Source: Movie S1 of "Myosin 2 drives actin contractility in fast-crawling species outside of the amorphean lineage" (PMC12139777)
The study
The authors ask whether amoebae of the Heterolobosea, a lineage evolutionarily distant from animals and Dictyostelium, have Myosin 2 and how their actin networks behave.

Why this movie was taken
It shows example "ghosts", cells lysed with detergent so that the actin cytoskeleton stays attached to the coated glass while cytoplasm is washed away. They are not living cells. Signal (white) is fluorescent phalloidin (Alexa Fluor 488), which labels and stabilises actin filaments. Three labelled panels, left to right: Dictyostelium (comparison species), Naegleria, Vahlkampfia; one ghost of each, at the same scale. Mg-ATP (1 mM final) is added during imaging; "+ATP" is printed in the later frames. Single focal plane just above the glass. Methods give 0.5 s intervals for Naegleria and Vahlkampfia and 3 s for Dictyostelium. Early time points were trimmed so that addition falls at about the same time in each panel. Each panel has its own clock (min:s), from 00:00 to 01:16, 01:22 and 01:24. Scale bar 10 µm.

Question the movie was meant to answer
What, if anything, happens to the extracted actin network of each species when Mg-ATP is added?

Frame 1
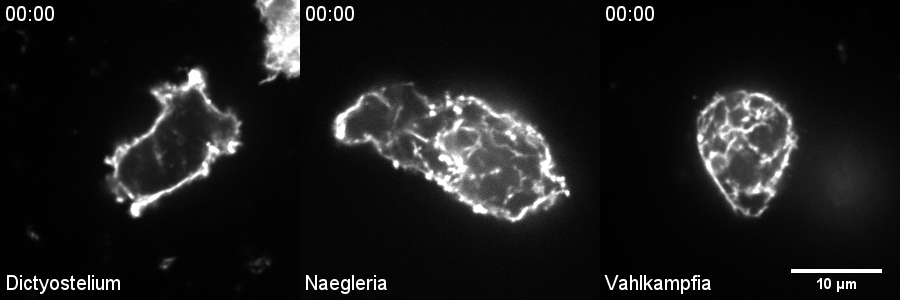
These three ghosts are what remains of amoebae after detergent has removed membrane and soluble cytoplasm: actin filaments, and whatever proteins stay bound to them, anchored to the glass. In a living amoeba, the cortical actin beneath the membrane is turned over continually and, in Dictyostelium and animal cells, pulled tight by Myosin 2, whose bipolar filaments slide actin filaments past one another using ATP. Here that fuel has been washed out, so any retained myosin should be locked onto actin in rigor, acting as a passive crosslinker. Phalloidin stabilises the filaments, and with the soluble actin pool gone, new assembly should contribute little. Adding Mg-ATP therefore asks whether a motor retained in each network can contract it; shrinkage would fit Myosin 2 but not identify it by itself.

No ATP label is present yet, and all three networks are still spread. The Dictyostelium ghost keeps a nearly continuous cortical rim around a sparse interior. Naegleria retains an elongated cortex studded with bright actin foci, plus internal strands and a ring-like structure, perhaps actin that surrounded a vacuole or other organelle. Vahlkampfia keeps a compact, teardrop-shaped cortex enclosing a dense mesh. A single frame cannot show whether these networks are under tension.

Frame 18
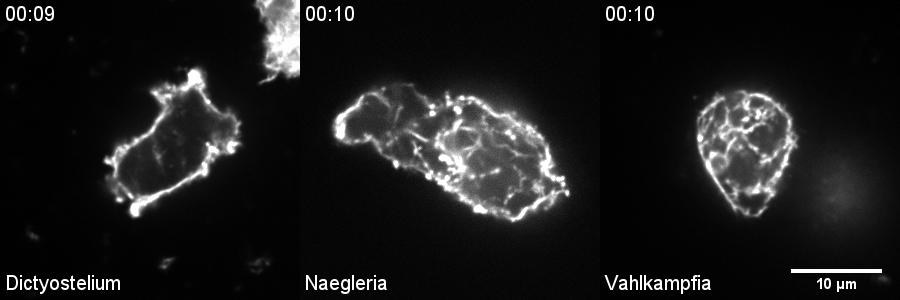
Without added ATP, all three actin networks hold still over these 9–10 s. The cortical rim of Dictyostelium, the bright actin foci and ring-like structure of Naegleria, and the mesh of Vahlkampfia all keep their positions, and no outline draws inward. The faint haze beside the Vahlkampfia ghost is out-of-focus material, not actin leaving the network.

This stillness is the baseline the test needs. It shows that washing, phalloidin binding and illumination do not by themselves make the ghosts shrink or fall apart on this timescale. It fits networks without fuel, in which any retained myosin is probably locked in rigor and crosslinkers and attachments to the glass hold the filaments in place. It does not show that the networks are slack, because tension left from the living cell could be balanced by those attachments. Nor does it show that a motor is present, since a network with no myosin would look just as still.

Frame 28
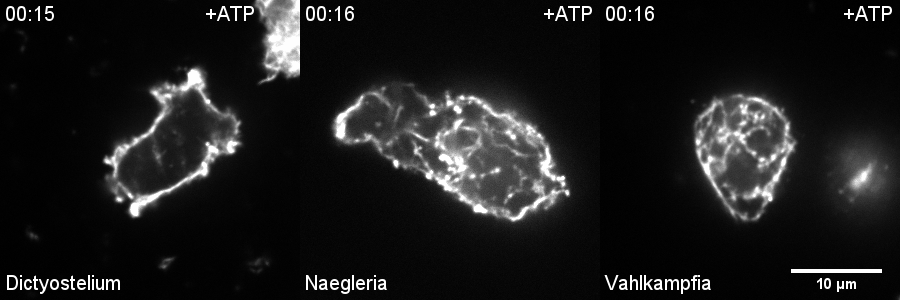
ATP solution is now arriving, but no actin network has contracted yet. Vahlkampfia is the only ghost that moves: its cortex and the mesh inside it shift together by about half a micrometre over 2 s or so, while the area it covers changes by less than 1%. An open arc inside looks a little rounder, which a small change of focus could produce. Motors pulling within the network would bring strands toward one another; a shift as one piece is better explained by the added liquid pushing the ghost or disturbing the glass it sits on. The haze beside it sharpens into a bright streak over the same seconds, probably loose actin carried into focus by that disturbance.

Naegleria and Dictyostelium keep their outlines, inner strands and foci just as before. Either too little ATP has reached these networks so far, or any motors it has freed from rigor are not yet winning against crosslinks and glass attachments. No ghost loosens or spreads either, so release of rigor links, if it has begun, does not visibly slacken the mesh.

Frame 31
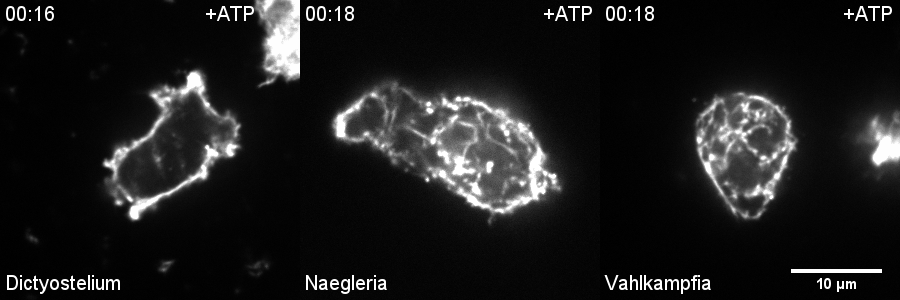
Naegleria's actin network is now starting to contract, within about 2 s of the ATP label. From 00:17 its broad end draws toward the body, so the whole ghost shortens from roughly 26.7 to 25.8 µm, and that end becomes rounder, with a small actin spur just outside the margin, perhaps a point still stuck to the glass. The narrow end barely moves, so the pull is probably winning where attachment is weaker. The ghost also shifts as a whole and blurs for about a second, probably from the liquid addition, so the apparent regrouping of inner foci and strands is less certain than the shortening. A shift of the whole ghost cannot bring its two ends closer together; an ATP-driven motor such as Myosin 2 can.

Vahlkampfia slides back most of the way to where it was before the liquid arrived, with its mesh and cortex intact, which supports a passive push. The bright mass beside it moves away while spreading and brightening, as loose actin carried by flow would.

Dictyostelium shows only a brief jolt at about 00:16. Its cortex keeps its shape.

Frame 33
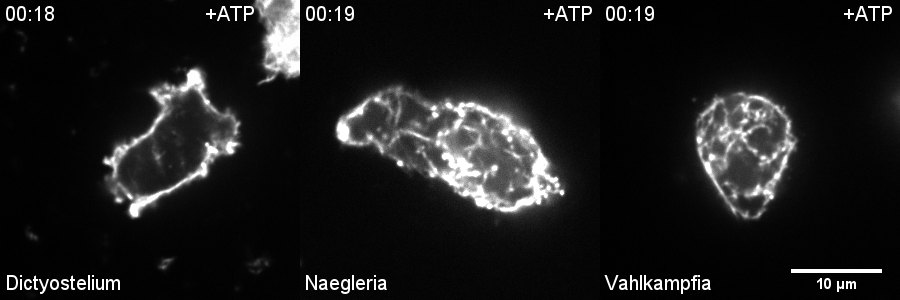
Naegleria's actin network continues to tighten, now mainly across its width. The ghost loses about another 4% of its area in just over a second as the two sides of the broad end come closer, and the cortex there brightens as actin is compacted. In the last half second the whole ghost also jumps by about three quarters of a micrometre and comes back into focus, with its shape almost unchanged in that step. That jump is probably the end of the disturbance from adding liquid, so it should not be read as one margin pulling in while the other holds. The ring-like structure looks much as it did before the blur, so shrinkage of the ring is not shown. Compared with the moment before contraction, the broad end has drawn in on several sides while the narrow tip has moved little. This convergence remains after the shift is discounted and points to pulling within the network.

Vahlkampfia's mesh and cortex hold still while the loose mass beside it is swept away, so its glass-bound network resists the current and has not yet contracted. Dictyostelium's outline remains unchanged.

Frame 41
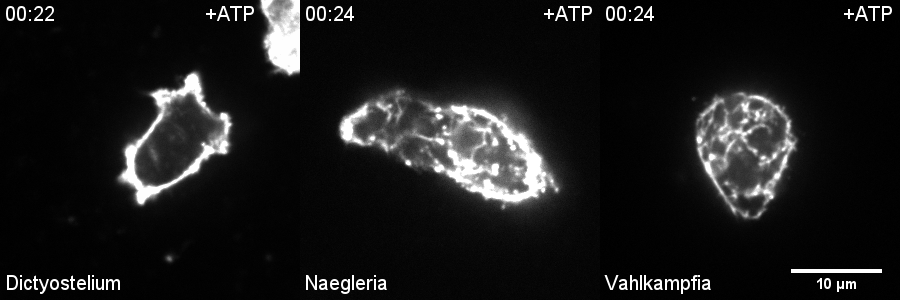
Dictyostelium's cortex now contracts, after keeping its shape for about the first 5 s of the ATP label. From about 00:20 on its clock, its lower end retracts by roughly 1–1.5 µm and the opposite side by nearly 1 µm, while the upper corner barely moves and is probably still anchored. The ghost loses about a fifth of its area in 2–3 s. Ragged fringes fold into a thicker, brighter rim, as expected if filaments are being compacted. Opposite edges converge, so flow is an unlikely cause, and this fits the Myosin 2-driven cortical contraction known in Dictyostelium. A neighbouring ghost draws in its fringe within about a second of this one, and small actin scraps on the glass collapse into compact dots or disappear over the same 1–2 s. Such a shared start suggests that the wait was for enough ATP to arrive, more than for this ghost's own attachments to give way.

Naegleria tightens more slowly. Its narrow tip now draws slightly toward the body and its broad end slims by 1 µm or more.

Vahlkampfia's mesh and outline hold almost unchanged, so contraction remains unshown there.

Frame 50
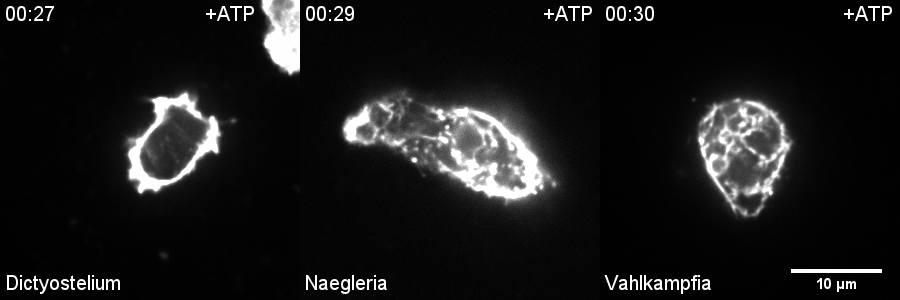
Vahlkampfia's network now begins to contract, and the start is abrupt. After more than 10 s of ATP with almost no change, its top and both sides begin moving inward at about 00:28, and by 00:30 the ghost has lost roughly 13% of its area. Internal loops crowd together while the pointed end scarcely moves. Margins and inner strands converge toward the ghost's interior, which drift or flow explains poorly. Cortex and mesh start together, so force probably spreads through a network that is already well connected.

Dictyostelium's cortex keeps contracting as one of its holdouts gives way. The upper corner, which barely moved before, retracts by about 2 µm, mostly from 00:23 to 00:26 at around 0.7 µm per second, and then more slowly. The opposite end and both sides also draw in while the rim thickens. A neighbouring corner stays put, trailing a thin actin fibre, so probably some glass attachments still hold against the pull.

Naegleria continues to tighten, losing another 8% or so of its area. Its middle flank recedes, leaving actin dots outside as if still stuck to the glass, and strands near the narrow tip gather into a small loop.

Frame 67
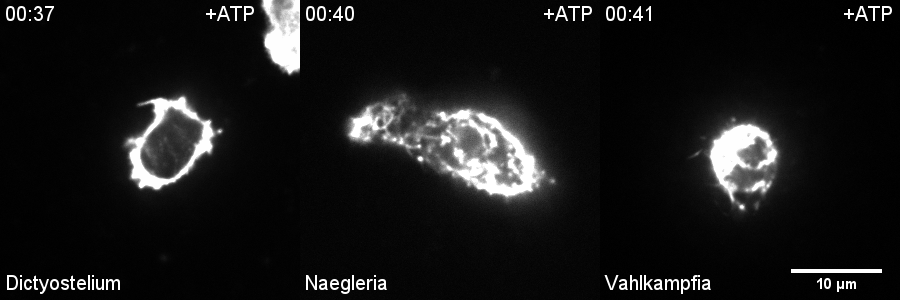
Vahlkampfia's actin network now contracts strongly, giving the largest response so far. In about 11 s the ghost narrows from roughly 10 to 8 µm, its rounded end draws in by about 2.5 µm, and it loses nearly 40% of its area, fastest at first and slower later. The pointed end hardly moves, and by about 00:36 its cortical arc breaks, probably because tension pulled against firm glass attachment. Small loops collapse into a dense actin mass along one side while larger gaps persist, and a thin fibre stays behind on the glass. This convergence and compaction strongly favour an ATP-driven motor, plausibly Myosin 2. The slowing may reflect crowded filaments or remaining anchors.

Dictyostelium has mostly finished its fast phase. Its cortex creeps inward by under 1 µm, leaving a thin actin spike at one corner.

Naegleria also slows, yet still loses about a tenth of its area as both its broad body and narrow end keep drawing in. Its narrow-end cortex fragments into dots and small loops, suggesting local tearing or detachment that may relieve some of the tension there.

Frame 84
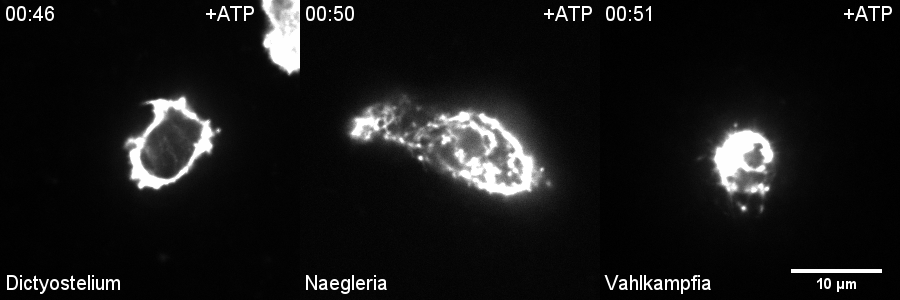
Vahlkampfia's actin network keeps contracting, but is now approaching a limit. Over about 10 s the ghost narrows from roughly 8 to 7 µm, its rounded end draws in by another half micrometre or so, and it loses about 15% of its remaining area. The enclosed gap closes from about 3.5 to just over 2 µm across, mostly in the first 5 s. Closure of an internal gap while the outer margin also recedes again points to pulling within the network. The bright actin spot at the pointed end stays fixed while strands leading to it thin, probably stretched or parting between anchor and contracting body. Fine spikes now fringe the rim, perhaps filaments still tethered to glass. Crowding, anchors or lost connections could explain the slowing.

Dictyostelium has almost stopped; only its corner spike shortens slightly, so its remaining pull and its resistance are probably near balance.

Naegleria tightens slowly, losing around 5% of its area in the same time. Its narrow-end loops become patchier and fainter, which could be further disruption, but bleaching or focus could contribute.

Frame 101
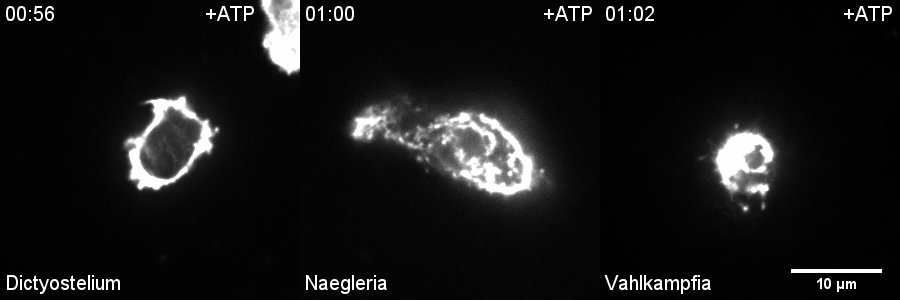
All three actin networks are now close to a standstill, though only Dictyostelium has truly stopped. Over about 10 s Vahlkampfia still creeps inward, its width falling by roughly 0.3 µm and its rounded end by about 0.2 µm or less, after far larger movements earlier. Its gap hardly changes, and its anchored spot at the pointed end stays in place. Naegleria creeps too, by a few per cent of its area. The slight fading of its narrow end and of the dots beside its broad end is more likely bleaching or focus than new disruption. Dictyostelium's rim and corner spike hold.

With 1 mM ATP supplied, fuel shortage is an unlikely cause of the slowing, though ATP is not measured here. Probably motors are stalling against crowded filaments and remaining glass anchors, or have lost the connections needed to transmit force. No network re-expands, so the compaction is stable over this interval, but stillness alone cannot distinguish sustained tension from filaments that are simply locked together. With little or no actin turnover expected, a ghost probably cannot rebuild its mesh for another round, as a living cortex can.

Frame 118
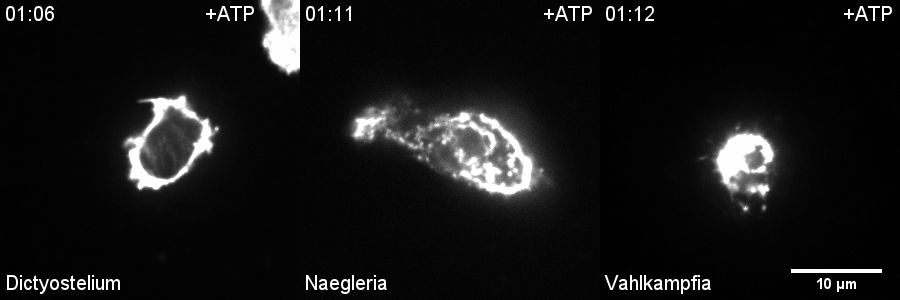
All three actin networks have now reached their plateau. Dictyostelium has held its thick rim for over 20 s, while the slow creep of Vahlkampfia and Naegleria has faded to 0.1–0.2 µm or less at most edges over these 10 s. Naegleria keeps the arc left from its ring-like structure, its inner foci and its patchy narrow end, and Vahlkampfia keeps its dense ring and small gap. No outline clearly re-expands. Vahlkampfia's spots at the pointed end hold their positions while the strands leading to them fade slightly, which bleaching could explain as easily as further parting.

The longer hold makes a brief pause between bouts of contraction less likely. Compacted, crosslinked filaments and the remaining glass attachments probably keep each shape, whether or not retained motors are still cycling. Naegleria's narrow-end fragments neither disperse nor join the body, so they are probably still anchored but poorly connected to the pulling network. That would help explain why this ghost remains elongated, although one ghost cannot define a species difference.

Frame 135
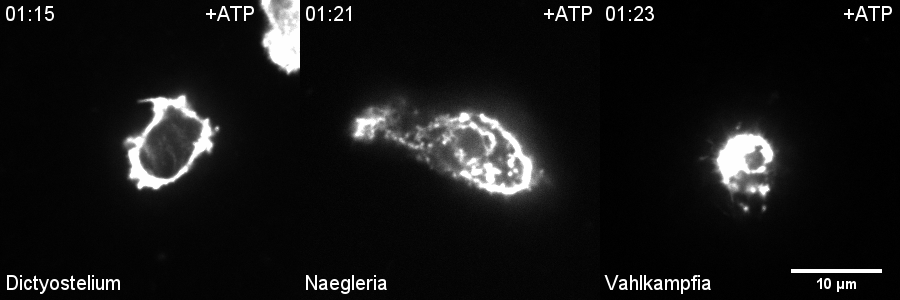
All three actin networks remain at their plateau, now for roughly 20 s in the two heteroloboseans and longer in Dictyostelium, with ATP present. Dictyostelium's rim, Naegleria's inner arc and foci, and Vahlkampfia's dense ring and gap keep their shape and position. Anchored remnants also stay put, so neither renewed pulling nor clear elastic recoil is visible. The contracted state is therefore stable over this period, probably held by crosslinks, crowding and glass attachments, whether or not motors still cycle.

Across the movie, each network kept its shape before ATP and drew inward afterwards. Dictyostelium and Naegleria each lost roughly 45% of their area, Dictyostelium by fast cortical retraction and Naegleria by an earlier start and a longer, slower tightening with local fragmentation. Vahlkampfia started last and collapsed most, by 60% or more. Because soluble cytoplasm was washed away, the force-generating machinery was probably retained on the actin in all three. This fits Myosin 2 in the two heteroloboseans but does not identify it; buffer-only addition, a non-hydrolysable ATP analogue, and myosin inhibition or localisation would test that. One ghost each cannot rank the species' contractility.

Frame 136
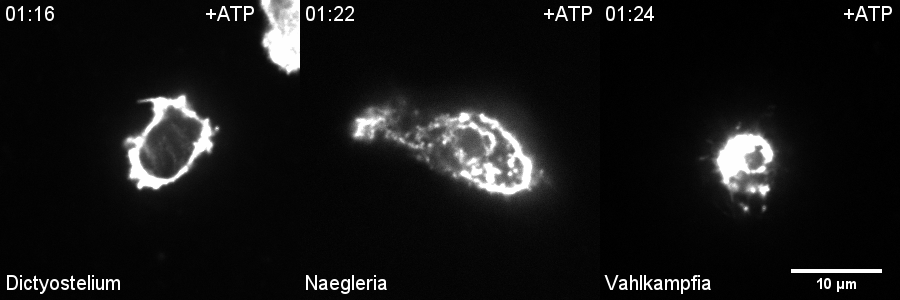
All three actin networks end the movie at rest. Over this last second, Dictyostelium's rim, Naegleria's inner arc, foci and narrow-end fragments, and Vahlkampfia's dense ring and anchored spots all keep their positions, and the small brightness differences are no more than flicker.

One second is short, but when Dictyostelium's cortex began to contract, its lower end moved about 1 µm in a second, and Vahlkampfia lost several per cent of its area each second during its collapse. Movement at that pace would show here, so rapid pulling has stopped, although very slow creep could go unseen. This adds to the longer plateau without changing its reading: the compacted filaments are probably held by crosslinks and glass attachments, and retained motors may be stalled, disconnected or still cycling without moving anything. Telling these apart would need a further test, such as cutting the rim to look for recoil or washing out ATP.

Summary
Detergent-extracted ghosts keep the amoeba's actin network and its bound proteins on the glass. Any retained motor lacks fuel until ATP arrives. All three networks kept their shape before ATP (00:00 to about 00:15), and all contracted afterwards.

Naegleria responded first, about 2 s after the ATP label: its broad end drew in from 00:17, the whole ghost kept tightening more and more slowly, and its narrow end later broke into fragments. Dictyostelium waited until about 00:20, then its cortex retracted and thickened as an anchored corner gave way, mostly by 00:27. Vahlkampfia was first only pushed about half a micrometre as one piece, probably by the added liquid. Its contraction began abruptly at about 00:28 and narrowed it from about 10 to 7 µm by about 00:50, leaving dense actin around a small gap and anchored spots behind.

By about 01:10 all three had essentially stopped, Dictyostelium well before the others, and none clearly re-expanded. ATP-driven motors probably compacted each network until crowding, glass anchors or lost connections halted movement. Without soluble actin, a ghost probably cannot rebuild its mesh as a living cortex would.

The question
After Mg-ATP is added, each species' extracted actin network contracts. Dictyostelium loses about 45% of its area, by fast cortical retraction; Naegleria loses about as much, by slower tightening with local fragmentation; Vahlkampfia loses 60% or more. The evidence is the unchanged area before ATP, the inward movement under way in all three by 00:27–00:30, and the compacted shapes that persist to the end.

The movie answers what happens in these ghosts clearly, but the cause only partly. Converging margins argue against flow or drift, and washed-out cytoplasm suggests the force generator stayed on the actin. This fits Myosin 2 in both heteroloboseans but does not identify it. There is no buffer-only control or inhibitor, and one ghost each cannot rank species.

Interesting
1. Contraction starts about 2 s after the ATP label in Naegleria, 5 s in Dictyostelium and 12 s in Vahlkampfia. In Dictyostelium a neighbouring ghost and loose actin scraps respond within a second or two of the main ghost, so arrival of ATP probably sets its timing. Vahlkampfia has no such companion in view, so slow delivery and slow failure of anchors cannot be told apart. The delays are clear, their cause is not. Releasing caged ATP, or adding a dye with the ATP, would test it.

2. Naegleria's broad end compacts while its narrow end, drawing in by only about 2 µm, fragments. Motors, crosslinkers or adhesions may differ along the cell, perhaps reflecting its former front and rear. The difference is clear; its link to polarity is a guess. Imaging cells live before extraction, then staining for myosin and crosslinkers, would test it.

3. Naegleria's ring-like actin structure deforms as the body contracts and ends as a thick arc along one side of a rounded space. It may have been a shell around an organelle, such as the nucleus or a vacuole. The change of form is fairly certain, the identity is not. Labelling nuclei and vacuoles before extraction would test it.

